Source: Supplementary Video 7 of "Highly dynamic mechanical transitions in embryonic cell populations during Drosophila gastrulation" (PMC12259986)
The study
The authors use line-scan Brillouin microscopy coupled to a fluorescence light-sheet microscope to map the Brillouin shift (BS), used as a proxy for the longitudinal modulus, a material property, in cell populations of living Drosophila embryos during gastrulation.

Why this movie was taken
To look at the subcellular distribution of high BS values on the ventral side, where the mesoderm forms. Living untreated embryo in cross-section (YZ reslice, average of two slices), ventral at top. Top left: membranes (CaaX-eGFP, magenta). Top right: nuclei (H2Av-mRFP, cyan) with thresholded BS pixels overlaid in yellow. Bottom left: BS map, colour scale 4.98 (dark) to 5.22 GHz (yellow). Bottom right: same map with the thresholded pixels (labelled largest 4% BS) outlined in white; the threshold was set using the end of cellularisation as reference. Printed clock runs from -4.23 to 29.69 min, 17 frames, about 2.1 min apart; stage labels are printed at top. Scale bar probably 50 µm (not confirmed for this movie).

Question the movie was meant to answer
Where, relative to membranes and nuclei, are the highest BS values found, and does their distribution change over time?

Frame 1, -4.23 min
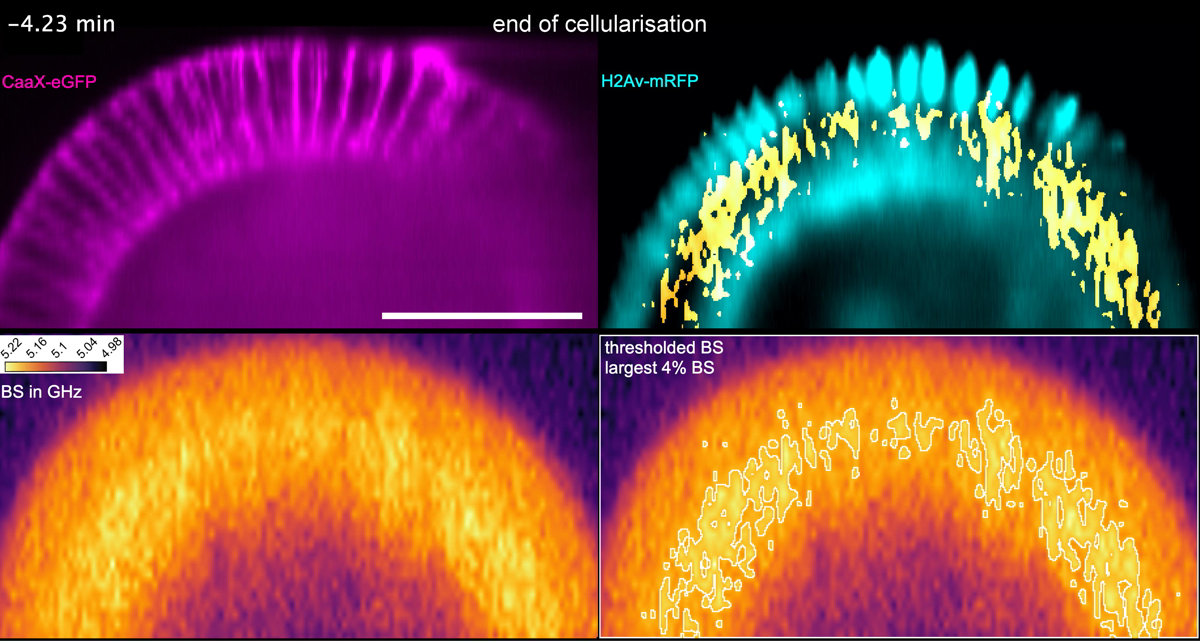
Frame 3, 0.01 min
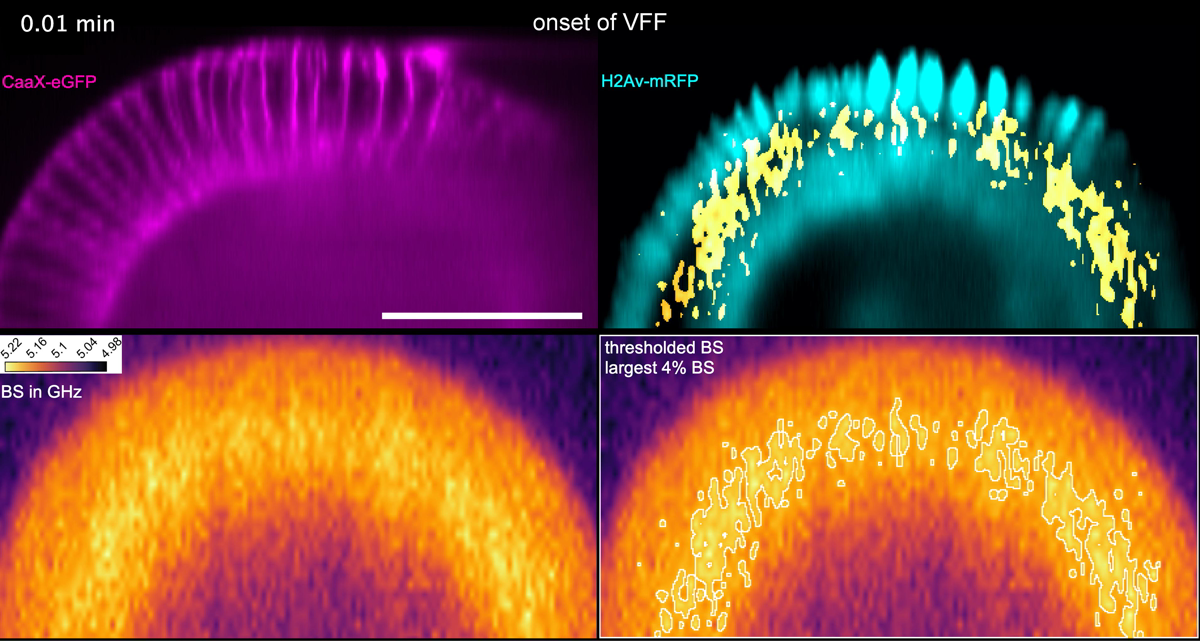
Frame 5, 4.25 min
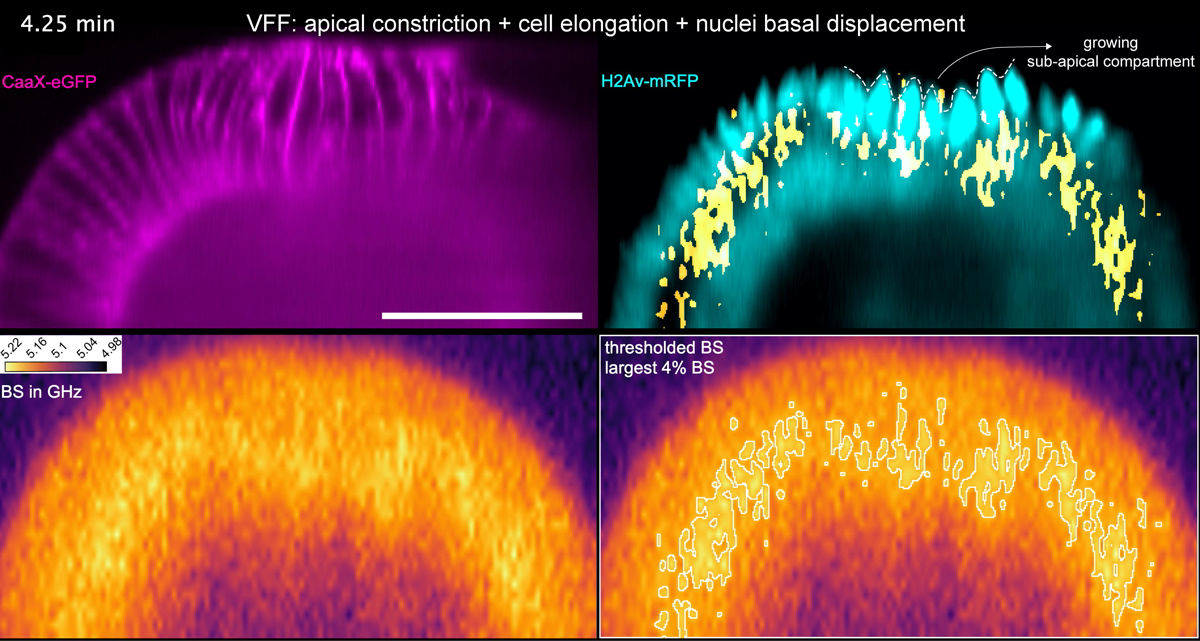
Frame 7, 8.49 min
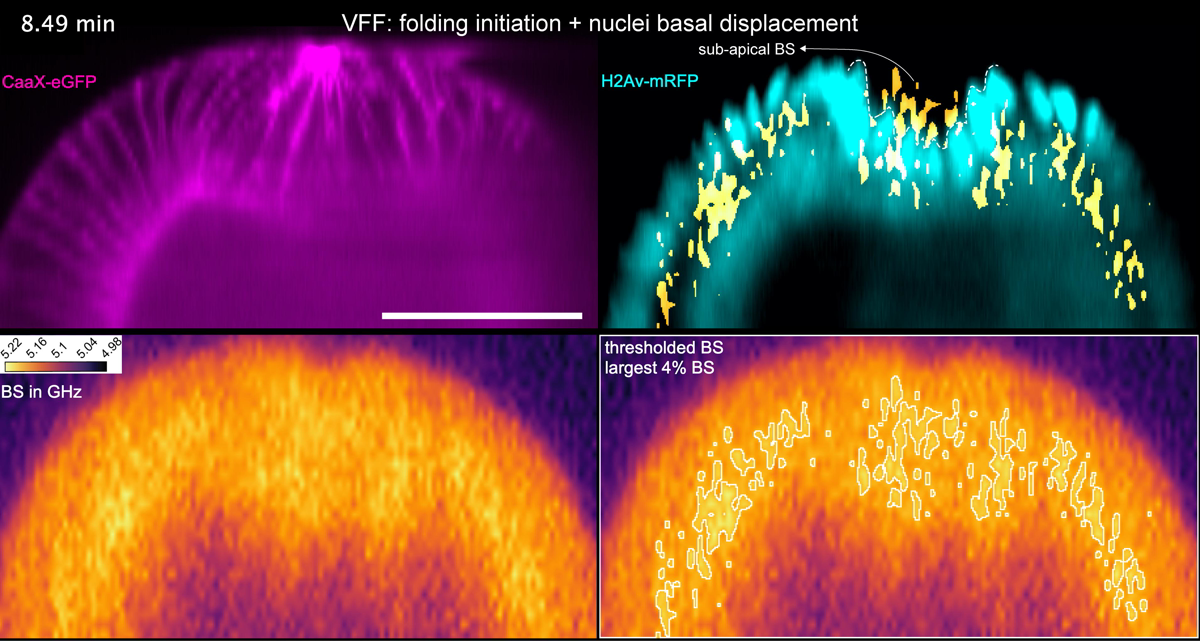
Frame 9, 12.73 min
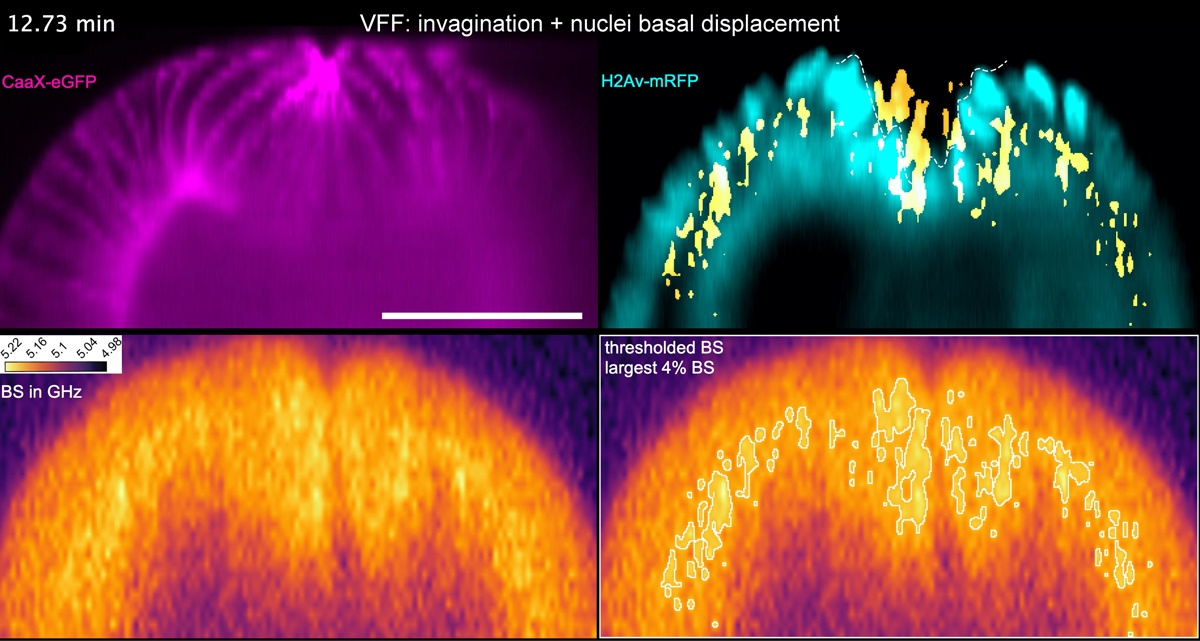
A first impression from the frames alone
The flank subnuclear high-BS band dissolves while the mesoderm rises. Seen: the dense band at the end of cellularisation becomes sparse on both sides, with most of the loss before 17 min and little recovery later. The fixed threshold makes frames comparable, and the notes record steady medium and no fall in yolk BS, which argues against drift. Inference: ectoderm cytoplasm becomes more compliant or hydrated, perhaps as subnuclear microtubule baskets or basal organelles from cellularisation reorganise. This could ease stretching toward the furrow, but it could equally be a passive effect of stretching or tissue moving through the section.

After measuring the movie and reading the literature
Flank cells lose Brillouin shift mainly below nuclei
While the fly embryo folds its belly inwards, the cells on its flanks lose Brillouin shift, as the paper already reports, and in all seven embryos measured the loss is larger in the inner part of the tissue below the nuclei than in the outer part.

What cannot be said comes first. These are display movies, not raw maps; density, index and flank microtubules were not measured, and the furrow-free test rests on one mutant embryo. Softening, hydration and mechanism are therefore untested.

What is seen is clear. At the end of cellularisation the flank ectoderm carries a high Brillouin-shift band under its nuclei. Its above-threshold pixels fall about 77% (left) and 86% (right) by 17 min and do not return, while midline pixels rise about fourfold. The threshold dramatises a modest fall of roughly 15 MHz at the peak.

I then measured all seven embryos in the six movies with one outline method. In 16 of 16 sectors the 21-30 um layer fell more than the outer 3-12 um layer: -7.5 to -30.2 against -7.0 to +5.2 MHz, with surrounding medium changing by at most 2 MHz. The outer layer is not perfectly constant, notably in Video 3 (-4.1, -7.0). In the authors' tracked neuroectoderm sector (Video 5) the 30-36 um layer falls from 176 to 158 by 19 min with little shortening, but 24-30 um only from 175 to 171. Video 6 is weakest: in the moving-mask sector the fall is spread over depth.

The first reader's claim that yolk is unchanged did not hold: an inner/yolk region falls about 15 MHz. The inner H2Av band also fades and moves outward while the CaaX basal edge stays in place. H2Av binds lipid droplets (PMC6089599), so this band may be droplet-rich. I infer remodelling of the basal cytoplasm together with thinning of the layer beneath it; thinning alone or depth-dependent optics remain possible. Loss of lipid from the band is unlikely, because Lsd-2 lies mostly deeper and moves toward the band (one embryo).

In the twist1 homozygote, the flanks still fall at 21-30 um (-10.2, -10.9) against -22.5 and -9.4 in the heterozygote. A normal furrow is not required there, but may add to the fall.

The source paper already reports the main result: whole-cell neuroectoderm BS falls 7.7 MHz by 23 min and dorsal ectoderm follows the same line (Fig. 1, Supplementary Fig. 2). Fig. 2b shows the flank pixels thinning without comment. Supplementary Fig. 3c marks only the twist1 mesoderm. What remains new is the depth pattern and the mutant flank. Splitting the existing ectoderm masks of the raw maps into apical and basal halves would settle it.

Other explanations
(a) Thinning or outward retreat of the layer between cell bases and yolk, so deep pixels become yolk: explains much of the 30-39 um fall and fits the fading H2Av band and falling inner ROI. Against as sole cause: 21-30 um, inside the cells by CaaX, falls too (but axial blur could mix layers). About 25% as sole cause; likely a contributor.
(b) Stretching by the furrow: for, the homozygote falls less on the right and at 30-39 um; against, it still falls, and the Video 6 dorsal sector falls while its mask is about 48 um tall. About 10%.
(c) Depth-dependent optics or index change: for, larger falls occur deeper and inner/yolk BS falls; against, midline BS rises at overlapping depths and medium is steady. About 10%.
(d) Loss of lipid droplets from the band: in Video 4 (1 embryo) Lsd-2 peaks deeper (40-48 um) than BS (24-40 um) and moves outward toward the band as BS falls. Unlikely, under 5%.
(e) Threshold artefact: excluded as sole cause because unthresholded means fall; it does exaggerate the appearance.

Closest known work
PMC12259986 (source; opened): nearest. Same ectodermal BS fall, whole-cell, N=5 per population. Left as new: its depth pattern (16 of 16 sectors) and its presence on the flanks of one twist1 homozygote. PMC10172129 (opened, passages): earlier line-scan Brillouin of ventral furrow; passages read concern the folding mesoderm, no flank depth profile. PMC6089599 (opened, passages): H2Av exchanges with lipid droplets and droplets shift toward the central yolk early in cycle 14; supports, does not prove, that the inner H2Av band is droplet-rich; no Brillouin. PMC4846315 (abstract only, plus the source paper's discussion): apical cortical tension, neuroectoderm said to stiffen; a different quantity. PMC10449164 and PMC9081377 (abstracts only): droplet allocation; lateral ectoderm in invagination.

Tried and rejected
Failed analyses: degenerate ellipse sectors; mask profile with the colour bar counted as embryo; a peak/inner-edge fit that crashed. The first outlines for V3 and V12 were distorted by the colour bar; they gave a left V3 flank falling about equally at all depths, which the re-traced outline did not. An earlier V6 profile in the moving mask sector fell at all depths (6-12 um 130 to 122, 24-30 um 157 to 144, from -4.2 to 17 min); the fixed dorsal sector fell -1.5 and -7.5 MHz, so V6 is the weakest case. Small fixed boxes of medium in V5 and V3 rose by up to about 6 MHz, but the whole visible medium changed -1.0 and -1.8. V5 is unreliable after about 25 min. Colcemid Video 10 not opened (five-movie limit), so the microtubule idea is untested.

